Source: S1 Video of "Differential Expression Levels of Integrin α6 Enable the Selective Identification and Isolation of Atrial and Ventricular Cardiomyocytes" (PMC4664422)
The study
The authors look for cell-surface proteins that could allow atrial and ventricular cardiomyocytes to be told apart and isolated from mouse hearts without genetic modification. They screen antibodies on embryonic hearts, sort cells by flow cytometry, and examine the sorted fractions.

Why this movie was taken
It is part of the check on cells after sorting. Hearts from wild-type CD1 mouse embryos (E15.5) were dissociated, and living cells were sorted for ERBB-2, used to select cardiomyocytes, and for a low level of integrin α6 (ITGA6). This fraction is called EL; a companion movie shows the ITGA6-high fraction. Cells were plated on fibronectin-coated dishes and filmed 24 h later. Single panel, greyscale transmitted light; no fluorescent signal is displayed. The recording is stated to last 10 s; the file has 90 frames, so about 0.11 s apart if it covers the whole recording. No clock or scale bar is visible in the supplied frames; scale is not given.

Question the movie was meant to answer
What condition are the sorted cells in one day after plating, and what, if any, activity do they show?

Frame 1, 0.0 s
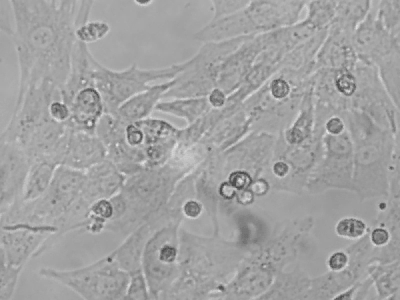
These are embryonic mouse heart cells selected for ERBB-2, the co-receptor through which cardiomyocytes sense neuregulin, and for low ITGA6, an integrin subunit of laminin receptors. From other work, fetal cardiomyocytes can fire spontaneously: membrane depolarisation admits calcium, the sarcoplasmic reticulum releases more, and sarcomeres shorten until calcium is pumped away. Gap junctions can pass the excitation on, so touching cells may beat together. The movie asks whether sorted cells have kept this machinery working, which a single frame cannot show.

One day after plating, many cells have survived sorting and re-attached. They have spread thinly on the fibronectin, probably through other integrins such as α5β1, and several show a pale oval nucleus with nucleoli. Neighbours meet along long borders, forming a nearly continuous sheet with a few bare gaps. Cells bordering these gaps have concave edges drawn between pointed attachments, as expected of a cytoskeleton under tension, though fibroblasts would do this too.

Scattered round, dark cells have not spread; some, like the granular one with attached fragments in the close-up, are probably dying, while others may simply be loosely attached. No striations are resolved, so cardiomyocyte identity rests on the sort, and chamber identity cannot be read from shape.

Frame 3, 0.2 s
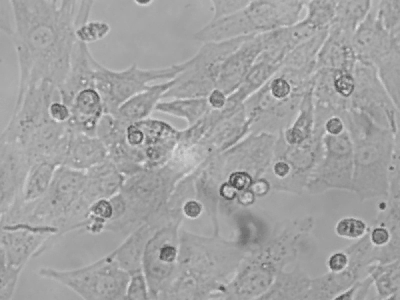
The sheet is already moving when the recording opens, and it is slowing to a stop, so it is probably finishing a relaxation. The shift is largest in the first tenth of a second and smaller in the next. The round granular cell at the far upper right moves back toward the centre, the vacuolated cell moves slightly toward it, and the round cells between them, including the cluster, settle too. The loose cell beside the large bare patch hardly moves, and opposed local displacements argue against stage drift.

A movement that starts fast and dies away fits elastic return: as calcium is pumped away, crossbridges let go, and stretched neighbours and adhesions draw the cells home. The contraction that would have loaded them lies before the first frame, so this is an inference. Crawling or stress-fibre tension would show almost nothing in 0.1 s, so the speed points to muscle. The round cells are probably carried passively on top. Calcium and voltage are not recorded, and a repeat is needed to call this a beat.

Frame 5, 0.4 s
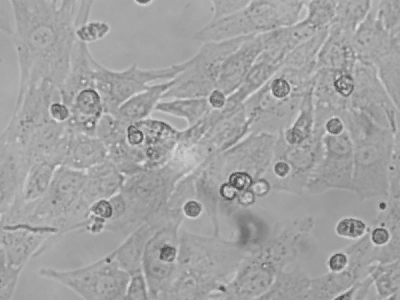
The attached cells are at rest for these 0.2 s, most likely in the pause between contractions. The vacuolated cell, the neighbouring borders, the round cluster and the granular cells toward the upper right all keep the positions they had settled into by 0.2 s, with no creep in either direction.

If the earlier shift was a relaxation, cytosolic calcium should now be low and few crossbridges engaged, and the cells would be lying at the length set by their adhesions and neighbours. In spontaneously active cardiomyocytes this is when the membrane drifts back toward threshold, helped by inward current through the sodium-calcium exchanger as the sarcoplasmic reticulum leaks calcium (known from stem-cell-derived ventricular cells, PMC6042741). A sustained contraction would also look still, but it would have to follow a movement that was dying away, which makes it less likely. Stillness alone cannot tell rested cells from cells that have stopped.

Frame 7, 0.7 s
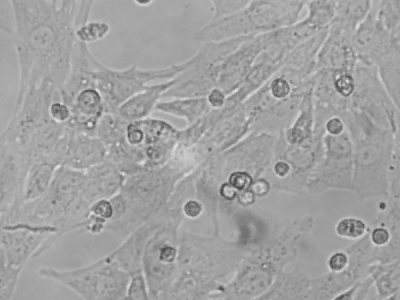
The cells contract, abruptly and together, in the last tenth of a second. Until then they hold still. Then the vacuolated cell and the gap above it are pulled upward, the large round granular cell to its left moves toward it, the round cell to its upper right shifts up and left, and the slender granular cell further right shifts right. The vacuolated and large round cells draw nearer, so the cells between them are probably shortening.

The loose cell beside the large bare patch stays put, which excludes stage drift, but the spread cells along the lower edge of that patch do move. The cells along the bottom of the field are pulled too, in other directions, so one cell dragging everything is unlikely. A jump from rest within one frame fits an action potential releasing calcium and engaging myosin, rather than recoil, which starts from a loaded position. Onset at separate places within one frame suggests excitation shared through gap junctions, though this is not measured. Regular repeats would be needed to show rhythmic beating.

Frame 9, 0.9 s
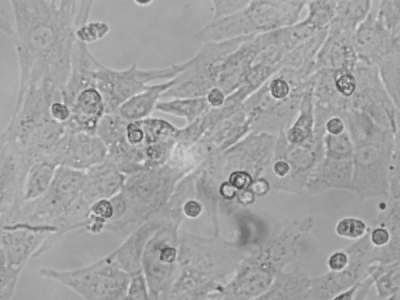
The contraction deepens, peaks near 0.8 s and begins to let go in places. The vacuolated cell travels furthest at 0.8 s, by about a tenth of a round cell's width, and has started back by 0.9 s. The slender granular cell and the round cell to the upper right of the vacuolated one are still held, while the round granular cell at the far upper right is still being pulled outward.

The round cluster is drawn upward, and the cells lower in the field move downward and sideways, so nearly the whole sheet is engaged rather than one corner of it. The cells between the vacuolated cell and the large round cell to its left stay shortened, while those between the two round cells toward the upper right are stretched. From other work, converging motion marks active contractile centres, with passive cells stretched around them (PMC5583397). Probably calcium has peaked and is being cleared by the sarcoplasmic reticulum pump and the sodium-calcium exchanger, with crossbridges detaching sooner at some places than at others. The round cells probably ride passively.

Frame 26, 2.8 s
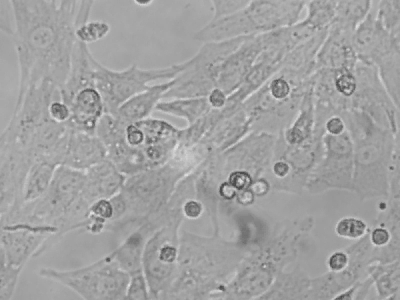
The attached cells are beating repeatedly, and each contraction is followed by full recoil. The beat under way at 0.9 s relaxes by about 1.3 s. A second begins at 1.6 s, is strongest at 1.7 s and has left the vacuolated cell by 1.9 s. The cells then rest until 2.4 s. At 2.5 s the vacuolated cell jumps upward again, holds at 2.6 s, is largely back at 2.7 s and rests by 2.8 s.

Onsets near 0.7, 1.6 and 2.5 s give a beat every 0.9 s. Probably spontaneous depolarisation triggers a short calcium transient, shortening cells that tug on their neighbours; calcium removal then lets the adhesions recoil. The vacuolated cell returns sooner than the round cells toward the upper right, so relaxation is not uniform across the sheet. Borders and spreading look unchanged, so the sheet withstands this load. The blurred shadow drifting steadily below is probably a floating cell, not contraction.

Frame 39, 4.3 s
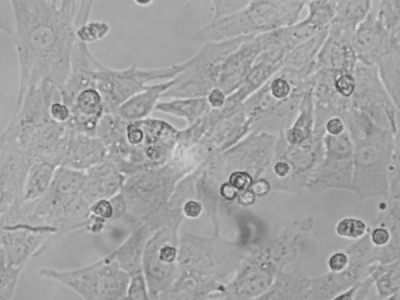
The sheet keeps a regular beat. The vacuolated cell is pulled upward at 3.4 and 3.5 s, is nearly back by 3.6 s, rests through 4.2 s and is pulled again at 4.3 s. With the onsets at 0.7, 1.6 and 2.5 s, this makes four successive intervals of 0.9 s, about 67 beats per minute given the assumed frame interval. The round cluster is drawn upward with each beat and then a little toward the vacuolated cell's side as it returns; it is probably dragged by the cells beneath.

Such regularity suggests a pacemaker in the culture rather than random twitches. In stem-cell-derived mouse ventricular cells, automaticity needs L-type calcium current and the sodium-calcium exchanger, while sarcoplasmic reticulum release and HCN current set the rate (PMC6042741). The long rest probably allows the sarcoplasmic reticulum to refill and the membrane to drift back toward threshold. Spreading and borders persist, so activity continues without visible detachment.

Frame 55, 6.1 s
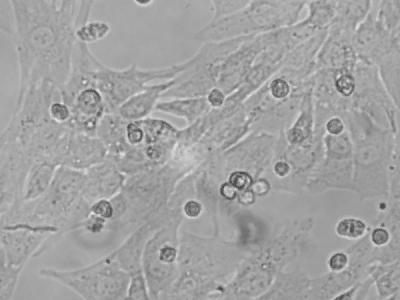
The attached cells are still beating at an unchanged pace. The vacuolated cell starts upward at 5.1 s, is held through 5.3 s, has largely returned by 5.4 s, rests for roughly half a second and is fully pulled again by 6.1 s. With the earlier onsets at 3.4 and 4.3 s, this gives three intervals of about 0.9 s in a row. A stable rate implies that each calcium transient is cleared, probably by the sarcoplasmic reticulum pump and sodium-calcium exchange, before the next depolarisation.

The pull is small but not local: most of the sheet moves with every beat, each part in its own direction. Borders and gaps show no lasting change, so adhesions take up the load elastically. Most unspread round cells move with the cells beneath them. The one below centre stays almost still, and none shows a twitch out of step with the sheet. The fragments beside the dying-looking cell seem darker only because the floating shadow has drifted over them. At least some sorted cells have therefore kept their automaticity, though rate alone cannot assign a chamber.

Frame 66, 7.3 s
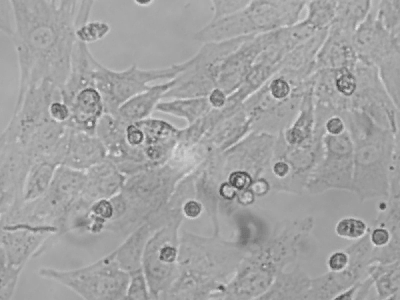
The attached cells complete another beat at the same pace. After resting from 6.4 to 6.9 s, the vacuolated cell is pulled upward within one frame at 7.0 s, has begun to return at 7.1 s, is about halfway at 7.2 s and is nearly home by 7.3 s. The onset is again about 0.9 s after the previous one. Fast shortening and slower return fit rapid calcium release followed by pump-limited removal, though few frames cover each twitch.

The return is uneven. At 7.3 s the slender granular cell is home, but the round cells toward the upper right are still displaced and finish later, so some cells probably hold tension longer or are slower to be let go. At rest the slender cell lies closer to the vacuolated cell than it did during the pull at 6.1 s, but by under one per cent of the distance between them, so the strip between is only slightly stretched.

Borders and spreading are unchanged, so the adhesions still recoil. The fragments beside the dying-looking cell are clear again as the floating shadow moves off, confirming that they had not changed.

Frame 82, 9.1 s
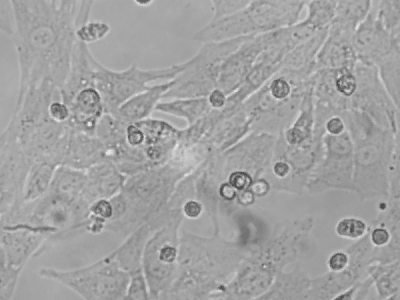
The attached cells beat twice more, and the sheet has not visibly changed. The vacuolated cell starts upward at 7.9 s, peaks at 8.0 s and is home by 8.3 s; it rests through 8.7 s, is pulled again from 8.8 to 9.0 s and is home by 9.1 s. Both onsets keep the 0.9 s spacing. The round cells toward the upper right are still displaced at 9.1 s, repeating the later return seen in earlier beats.

The steady rate probably reflects a stable pacemaker setting each calcium transient. In fetal and neonatal mouse ventricular cultures, beats start at the culture's edge and the starting site often switches (PMC9541716); no origin can be located in this field.

The vacuolated and slender cells return to their earlier resting positions, so repeated pulling has produced no detectable creep at their adhesions. A bright body beside the vacuolated cell drifts steadily, in the same direction as the floating shadow, until it overlaps a stationary granule. It ignores the beats, so it is probably a particle carried in the medium rather than a vesicle. At least some sorted cells thus remain attached and spontaneously contractile one day after plating.

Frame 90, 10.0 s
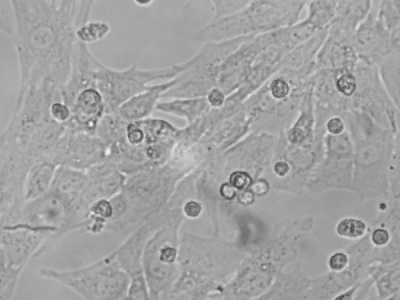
The attached cells begin another beat, slightly late. They rest through 9.8 s; by 9.9 s the vacuolated cell and the round cell to its upper right are pulled upward, and the slender granular cell to the right, as in earlier contractions. At 10.0 s the vacuolated cell has just begun to ease, while the round cell at the far upper right is still moving outward, so most of this beat's relaxation is not seen.

This onset follows the one at 8.8 s by about 1.1 s, the longest interval so far against about 0.9 s for the rest. One long pause does not establish slowing or arrhythmia; a pacemaker that reached threshold late, or a switch of the leading cell, would look the same. The pull is as large as before, so probably calcium release and crossbridge force are unchanged, though neither voltage nor calcium is measured.

One day after plating, then, this ERBB-2-selected, ITGA6-low fraction contains spread, spontaneously beating cells, as expected of cardiomyocytes, alongside unspread ones. How many beat themselves, rather than being dragged, and which chamber they came from remain unresolved.

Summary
The attached cells in this sorted heart culture beat spontaneously and nearly as one sheet. The movie opens on the end of a relaxation. Eleven beats then begin near 0.7, 1.6, 2.5, 3.4, 4.3, 5.1, 6.0, 7.0, 7.9, 8.8 and 9.9 s. The first ten are about 0.9 s apart, roughly 67 per minute; the last comes after about 1.1 s. The vacuolated cell is displaced for about 0.3 s per beat and other cells for up to 0.4 s, and the sheet then rests. Cells recoil to the same positions, with borders and spreading intact.

Probably a pacemaker depolarisation releases calcium, sarcomeres shorten against fibronectin adhesions and neighbours, and calcium removal allows elastic return. Voltage, calcium and sarcomeres were not seen. Most round, unspread cells ride on the sheet; some are probably dying.

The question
The movie answers the question clearly for the culture and partly for individual cells. One day after plating, many cells are attached, spread and in contact, while a minority are round and unspread (0.0 s). Spontaneous, regular beating moves most of the sheet. The best evidence is rest versus pull at 2.4 and 2.5 s, recoil by 2.8 s, and repeats throughout. Cells at the top and bottom of the field are pulled in different directions from the same frame, which suggests shared excitation rather than one cell dragging all. This supports functional cardiomyocytes surviving the sort. The companion ITGA6-high cells also beat about once a second, so beating does not separate the fractions. The movie does not show what fraction beats, purity, or chamber. In other work at E11.5, ITGA6 was absent from compact ventricular myocardium, and sorted ITGA6-negative cells positive for ITGA1 and ITGA5 had mostly ventricular-like action potentials (PMC4556377).

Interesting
1. The sheet shortens in some places and is stretched in others. The vacuolated cell and the large round cell to its left approach by about 4% of their spacing each beat, while two round cells toward the upper right separate by about 3%. The strip between the vacuolated and slender cells lengthens by under 1%. Contractile cells may be dragging weaker or non-muscle neighbours. I am moderately sure. Calcium imaging followed by cardiac troponin T and fibroblast staining of the same cells would test this.

2. Relaxation is staggered. Onset is almost simultaneous, but the round cells toward the upper right and the round cluster return 0.1 to 0.2 s after the vacuolated and slender cells, beat after beat. Some round cells are pulled first one way and then another. This could reflect different twitch durations, conduction delay or slow passive recoil. The stagger is well supported; its cause is not. High-speed voltage and calcium imaging, with and without a gap-junction blocker, would separate these.

3. The last interval, about 1.1 s, is clearly longer than the nine before it. It could be ordinary pacemaker variability; the ITGA6-high movie contains one pause of about 1.3 s. Confidence that it marks slowing is very low. Minutes of temperature-controlled recording, then HCN block with ivabradine, would test it. In stem-cell-derived ventricular cells that drug slowed beating only modestly (PMC6042741).

